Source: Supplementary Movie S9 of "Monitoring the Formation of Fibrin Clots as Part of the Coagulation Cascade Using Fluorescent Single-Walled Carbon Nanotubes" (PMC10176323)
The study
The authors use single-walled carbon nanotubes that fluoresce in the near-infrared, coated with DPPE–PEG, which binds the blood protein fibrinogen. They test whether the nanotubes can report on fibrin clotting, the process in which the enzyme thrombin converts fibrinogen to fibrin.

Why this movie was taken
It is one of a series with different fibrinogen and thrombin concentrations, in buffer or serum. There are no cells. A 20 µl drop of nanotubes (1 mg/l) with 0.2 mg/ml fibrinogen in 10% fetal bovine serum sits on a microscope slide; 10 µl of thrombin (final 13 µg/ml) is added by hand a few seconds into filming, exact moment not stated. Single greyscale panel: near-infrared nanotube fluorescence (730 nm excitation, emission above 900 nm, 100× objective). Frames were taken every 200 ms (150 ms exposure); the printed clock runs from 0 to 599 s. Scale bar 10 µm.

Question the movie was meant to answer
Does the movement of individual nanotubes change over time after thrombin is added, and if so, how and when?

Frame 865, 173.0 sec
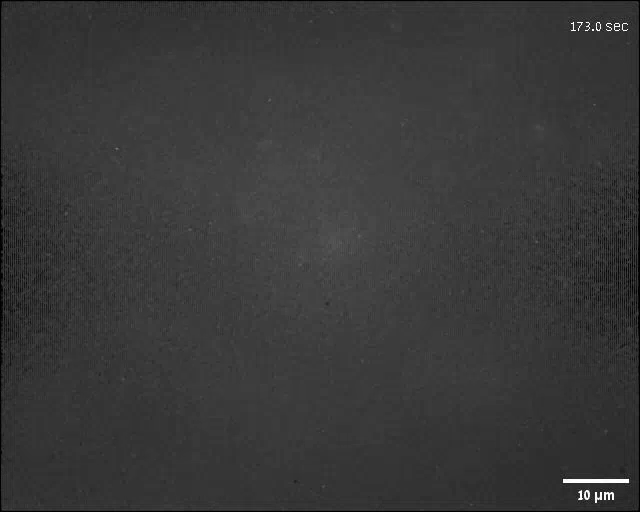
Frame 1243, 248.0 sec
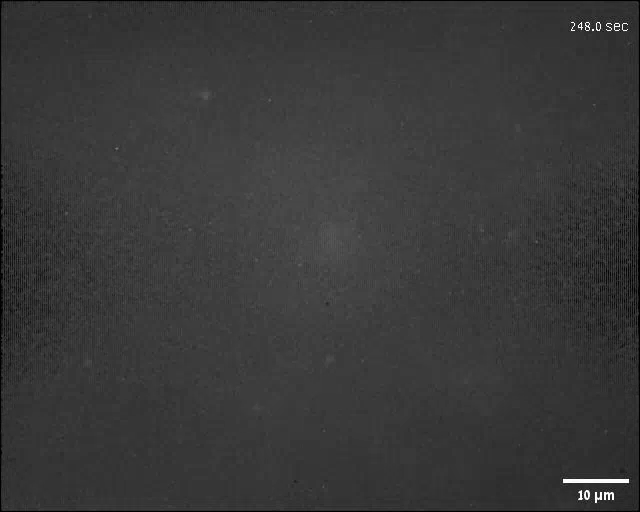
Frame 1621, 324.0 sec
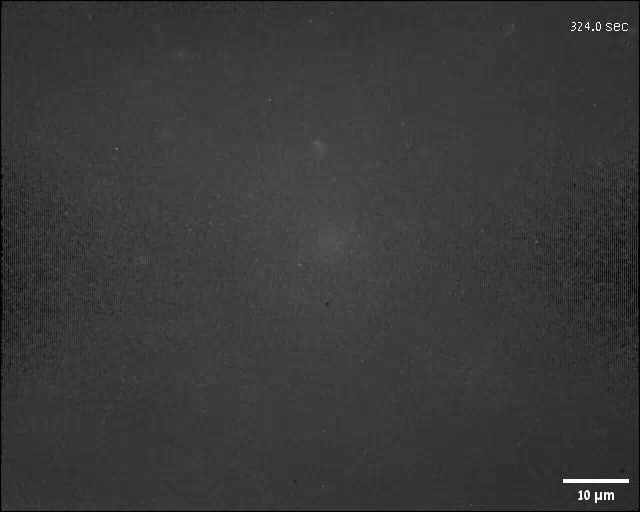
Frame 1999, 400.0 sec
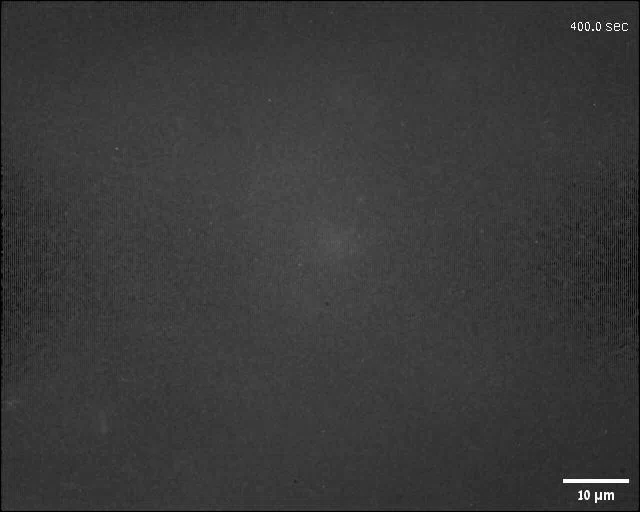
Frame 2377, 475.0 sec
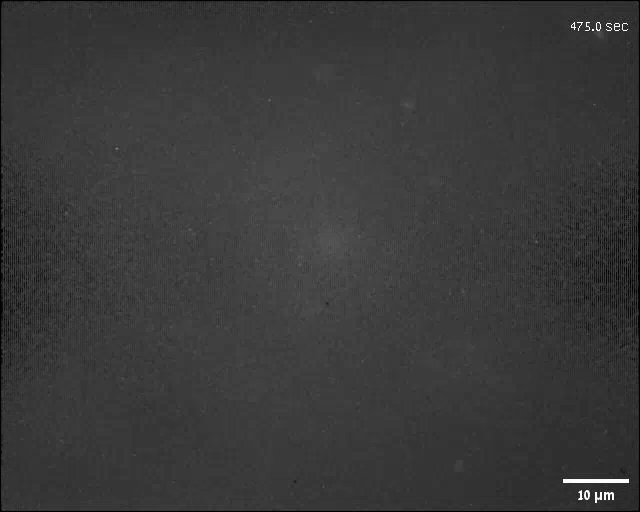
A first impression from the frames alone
One nanotube confined for over a minute in liquid where all others move freely. Seen: from about 294 to 362 s one spot was found in 52 of 60 seconds. It jiggled by about a micrometre and faded and brightened as if bobbing through focus. By the earlier measurement, its mean squared displacement rose only from about 0.4 to 2.4 µm² between 1 and 40 s. Free diffusion at the field's typical 2 µm²/s would give about 300 µm². Established: fibrinogen binds the DPPE–PEG coat, and fibrin can tether or enclose a tube. Inference: the tube is on a flexible tether or in a soft pocket, perhaps a lone fibrin strand, in liquid that has not gelled. If so, single tubes could report sparse fibrin that bulk tests miss. A large free cluster is unlikely because the spot is compact, but contact with the glass remains the main rival.

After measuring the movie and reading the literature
One nanotube held for a minute, then lost
In a drop treated to form clots where almost all glowing nanotubes kept drifting freely, one stayed within a few micrometres for over a minute and then left; what held it was not tested.

Fibrinogen-coated nanotubes should slow when thrombin turns fibrinogen into a fibrin mesh. In this serum movie (S9) the focal plane stays liquid: at 1 s spacing the tubes diffuse at about 2.6 µm²/s, close to 2.0-2.3 in the liquid movies S6, S8 and S11. The reader reported one exception.

The exception is real, but it is one event. A compact spot near the upper edge was detected in 60 of 69 sampled seconds from 294 to 362 s. A blind search of the movie returned only this long hold. Its mean squared displacement, 0.32 µm² at 1 s and 2.3 µm² at 40 s, matches the reader's, and two localisation methods agree. No simulated free walk stayed so close for a minute. It is not a compression ghost.

The spot seems to have rested twice: after a loose start it stayed near one position, shifted about 1.6 µm near 339 s, and stayed near a second until it left. The points are few and correlated, so this is suggestive only.

What held it is untested. There is no fibrin label, no long thrombin-free control and no record of focal height. The other movies help a little. S6, S8 and S11 gave no hold of 15 detections or more in about 40,000 detections; S9 gave one in 3,084. The test can see such a hold: added to those movies' pixels, it was recovered in 12 of 12 placements. S4, S5, S10 and S12, where tubes become broadly immobile, gave 14-73. This leans towards sparse or soft fibrin (about 45%) over reversible sticking to glass (about 40%). Against fibrin, the hold is looser than the median in all four gelled movies, detections returned near the site at 480-486 s as a sticky patch could give, and one event could fall in S9 by chance (0.07-0.25). Shorter loitering is as common or commoner in the liquid controls.

The source paper reports many tubes held by fibrin and shows three in Fig 4c, but plots only averages for this condition; Figures 3, 4 and S5 do not show this event. Confined nanotube motion in forming gels is known (PMC9706665). What is left as new is one loose hold that ended while neighbours stayed free, in limited searches.

Decisive tests: 200 ms tracking, labelled fibrinogen, a plane well above the glass, and thrombin-inhibited drops.

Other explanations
1. Reversible sticking to glass or a protein film on it, about 40%. For: bobbing and release can happen at a wall; focal height unknown; detections returned near the site at 480-486 s, as a sticky patch could give, though fibrin there would too. Against: 0 of 3 liquid movies show a hold, and phospholipid-PEG tubes were reported not to stick noticeably to glass (PMC5707610). One event cannot exclude it.
2. A tube carried by a loose clot fragment or dense droplet, about 10%. For: the shift of about 1.6 µm. Against: no large bright body is seen; dark material would be invisible.
3. A freely diffusing large aggregate, about 3%: compact image, and so slow a body would be several micrometres across.
4. Several passing tubes linked together, about 1%: time-shuffled linking gives none, and elsewhere close 1 s pairs fit free diffusion (137 seen, 125 modelled). One passing spot at 323 s was excluded. Raw-rate tracking could not be run.
5. Codec ghost, hot pixel or dust, under 1%. Detections in the same box in other FBS movies did not exceed chance; S8 had 7 scattered ones at 443-450 s, which are not a hold.

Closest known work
PMC10176323 (source, opened): nearest. Same tubes and proteins held by fibrin, but many together and more tightly.
PMC9706665 (passages opened): nanotubes in peptide gels diffuse only within confined regions, then become immobile by 24 h; different gel, no release into liquid.
PMC5707610 (passages opened): phospholipid-PEG tubes show little sticking to glass.
PMC4729864 (passages opened): DPPE-PEG tubes bind fibrinogen; tubes fixed on glass by drying.
PMC11492180 (passages opened): review repeating the collective slowing.
PMC6187709 (abstract only): tethered particle motion is established.
Left as new: one tube loosely held for about a minute and then lost, while its neighbours stayed free.

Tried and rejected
The 200 ms data could not be reached. A first all-movie detection returned nothing, probably a timeout, and was rerun. Codec ghost, dust and time-shuffled linking did not account for the spot. Shorter loitering is not special to S9: at a 12 px radius, tracks of 8 or more detections number 2 in S8, 4 in S11 and 12 in S6 against 1 in S9, and at 8 px S11 has 1, so only the long hold separates S9. Hold counts in S5, S10 and S12 are rough because shuffled counts are high, and tubes stuck for most of a movie are removed by the median background. Searches found no single probe caught and released in fibrin.

